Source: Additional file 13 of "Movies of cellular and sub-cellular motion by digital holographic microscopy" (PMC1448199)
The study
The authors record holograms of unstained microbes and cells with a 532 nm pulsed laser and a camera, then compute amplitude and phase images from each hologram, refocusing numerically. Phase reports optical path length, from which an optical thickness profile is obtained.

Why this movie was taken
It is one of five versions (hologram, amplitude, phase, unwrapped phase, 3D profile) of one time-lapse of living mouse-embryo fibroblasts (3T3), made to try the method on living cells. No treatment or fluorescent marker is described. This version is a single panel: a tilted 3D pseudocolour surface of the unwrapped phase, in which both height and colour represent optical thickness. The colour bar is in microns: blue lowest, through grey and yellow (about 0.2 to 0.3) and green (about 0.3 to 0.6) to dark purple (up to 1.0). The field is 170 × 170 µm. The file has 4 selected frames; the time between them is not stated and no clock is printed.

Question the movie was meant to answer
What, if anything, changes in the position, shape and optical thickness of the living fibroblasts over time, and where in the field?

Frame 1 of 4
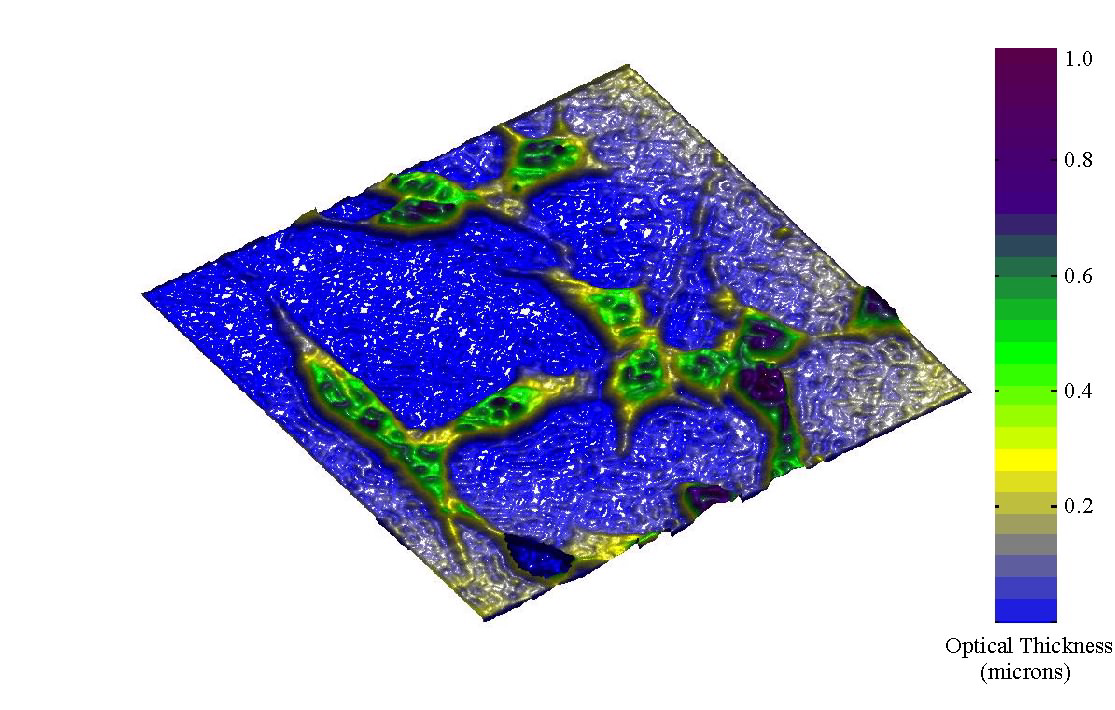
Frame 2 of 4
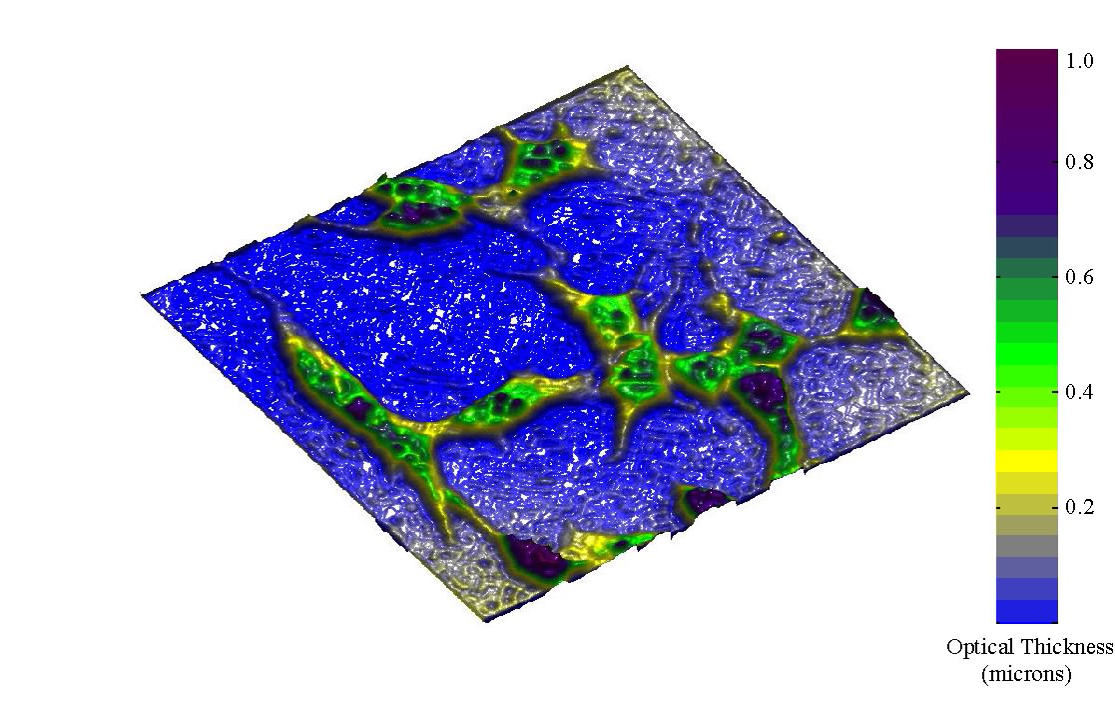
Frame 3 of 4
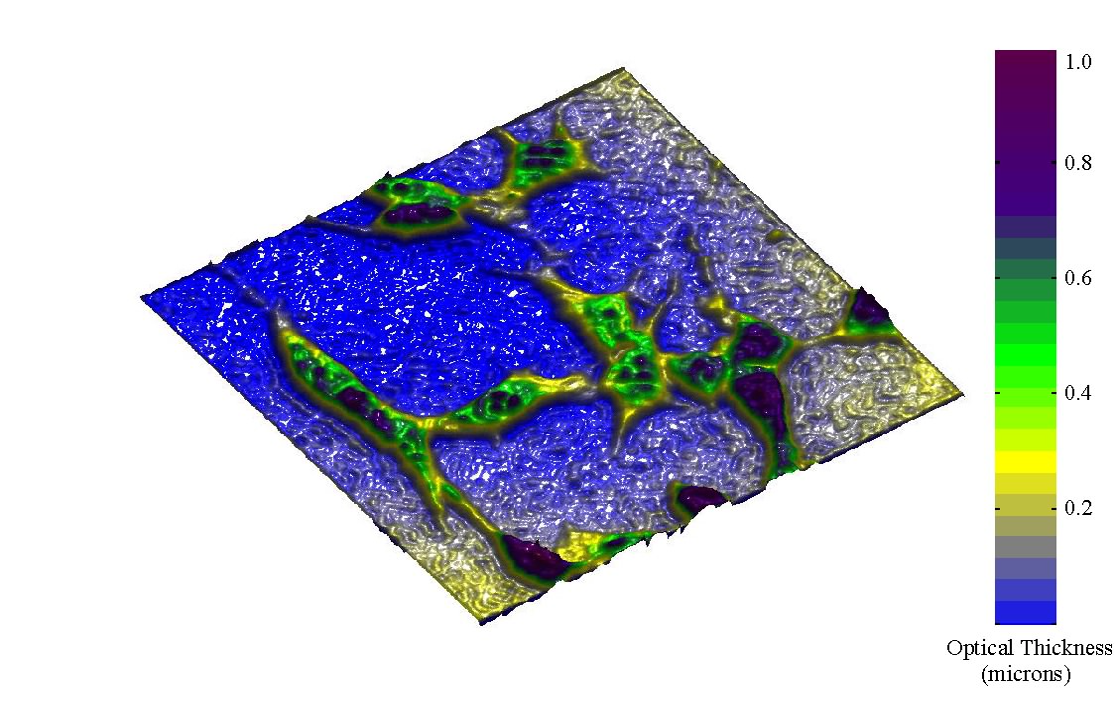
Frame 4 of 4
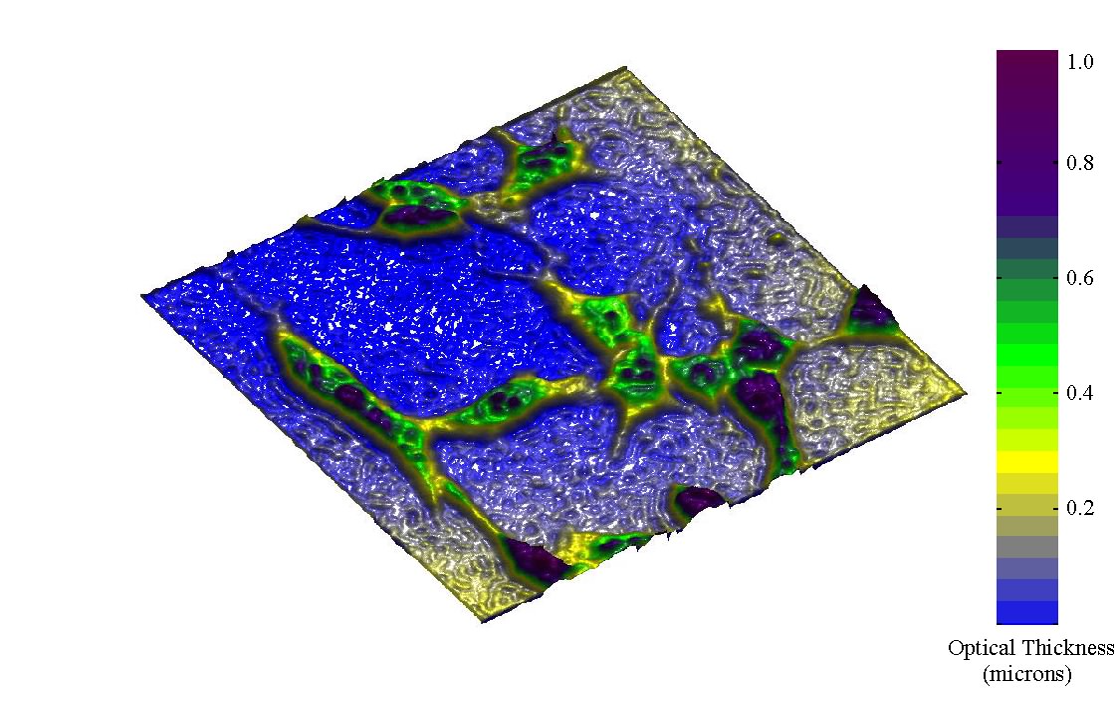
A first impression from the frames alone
Sister branches have opposite fates: the free one retracts while the attached one is stretched. The free branch draws back in every interval, while its sister stays joined to the thick neighbour and lengthens. Both leave the same fork, so a whole-cell contraction alone does not explain the difference. A cell-cell contact may anchor one branch, or the two may differ in substrate adhesion. Alternatively, the attached branch may belong to the neighbour, so the fork would be a point where two cells overlap.

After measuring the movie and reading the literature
Free tail shortens as neighbour-linked strand lengthens
At the one forked cell end in four snapshots of living mouse fibroblasts, a free tail is drawn in while a strand joined to a stationary neighbour gets longer, which is what a cell crawling away from that neighbour would show anyway.

The tests that would settle this claim, namely which cell owns each branch, whether the strand is under tension and how each branch adheres, cannot be run on four unlabelled frames. There is one fork in one movie, and the four companion files decoded black.

A long fibroblast ends in a fork: one arm lies free, the other runs to a thick cell at the border. The first reader saw the free arm retract in every interval while its sister was stretched, and proposed that contact or adhesion gives them opposite fates.

I flattened the tilted rendering into a 170 um square; features expected to be still moved no more than about 1-2 um. The net change is real. Distance from fork to neighbour rises 20.3, 25.5, 26.8, 29.5 um. The free arm shortens by eye about 27, 20, 20, 15 um, and at one contour 15.3, 12.3, 12.0, 9.1 um. Two details fail: shortening relative to the fork is near zero between frames 2 and 3 at most thresholds, and the strand does not thin beyond one colour step, so stretching in the mechanical sense is not shown.

The whole cell is moving. Its front advances from y = 51.5 to 39.0 um, the rear of its body from 112.5 to 97.8, and its side arm by about 7 um, while the neighbour's edge holds within 3 um. A strand tied to a still cell must then lengthen, and a free tail be drawn in. In the one other attached strand measured, between cells that barely moved, length stayed at 13-14 um; one free process on a stationary cell kept its tip, although rising background weakens that comparison. Each is a single case, consistent with movement as the driver but not proof.

Whether the arms are sisters is open. The strand joins from the side and carries a separate bead about 0.6 um thick in all four frames, as a neighbour's swollen process would. Against this, the bead travels with the main cell and is joined to it by material at least as thick as the strand.

The paper says only that selected frames of migration are shown; Figure 3 is a still of a single cell in a smaller field. Abrupt tail retraction in migrating fibroblasts is established, as are rear adhesions that hold tails, tension across contacts and threads drawn out as cells part. What remains is one more example: genuine movement, mostly explained by geometry, with the causal reading untested.

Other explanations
1. The attached strand is the neighbour's process, its swollen end touching the main tail, so the branches are not sisters (about 45%; compatible with the main explanation). For: a separate bead 0.60-0.63 um thick in 4 of 4 frames, with a lower saddle before the main body, and side-on junction. Against: the bead travels with the main cell, and the saddle (0.34, 0.45, 0.42, 0.33 um) is as thick as or thicker than the strand on the neighbour's side (0.28, 0.29, 0.31, 0.32), so thickness alone joins it at least as well to the main cell.
2. Contact or a difference in substrate adhesion decides which branch is retracted (about 15% as an added cause). Not testable here. One free process on a barely moving cell kept its tip, so a free end alone is not sufficient.
3. Whole-cell contraction rather than migration. Against: the front end advances (51.5 to 39.0 um) as the rear withdraws, so the body shifts rather than shrinks towards its middle. About 10%.
4. Thread drawn out between parting cells (nanotube-like). Geometry fits, but an apparent width of about 3.5 um suits a cytoplasmic process better. About 5-10%.
5. Drift, tilt, background ramp or unwrapping. Errors of 1-2 um against net 10-20 um; the frame-1 blue neighbour is an unwrapping or colour failure next to, not on, the fork. Below 5% for the net change; interval-by-interval changes after frame 2 are partly within error.

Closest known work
Nearest: PMC10881163 (opened): fibroblasts migrate with irregular, abrupt retractions of a narrow trailing edge, often passive on release of adhesions. Same: tail retraction in migrating fibroblasts, NIH3T3 included. Left as new: only a single example of a free branch beside a neighbour-linked strand.
PMC7463699 (opened): holographic phase imaging of Rat2 fibroblasts; rear adhesions stabilise the tail and must be destabilised for retraction. Same modality; no such fork in the passages read.
PMC7265309 (opened): dendritic cells retract all but one competing protrusion through microtubules and Lfc. Same branch-selection idea; other cell type, no neighbour link.
PMC4761371 and PMC4398973 (opened): tension builds across cell-cell contacts before separation, and cutting the link increases recoil. Lamellae, haemocytes.
PMC6627088 (opened): contacting cells draw out tubes as they move apart. Same geometry, thinner structures.
Only passages around search words were read in these papers.

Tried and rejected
Automatic ridge-end detection by thickness contrast and by brightness relief against background paths: failed on the free branch and the comparison process. 0.30 um contour lost the free branch; 0.14-0.16 um contours merged the comparison process with background in frames 3-4. 0.40 um body-rear threshold is erratic. Stretch as thinning: not found beyond one colour step. Whole-cell contraction: not supported by the front's advance. Sibling movies: undecodable.

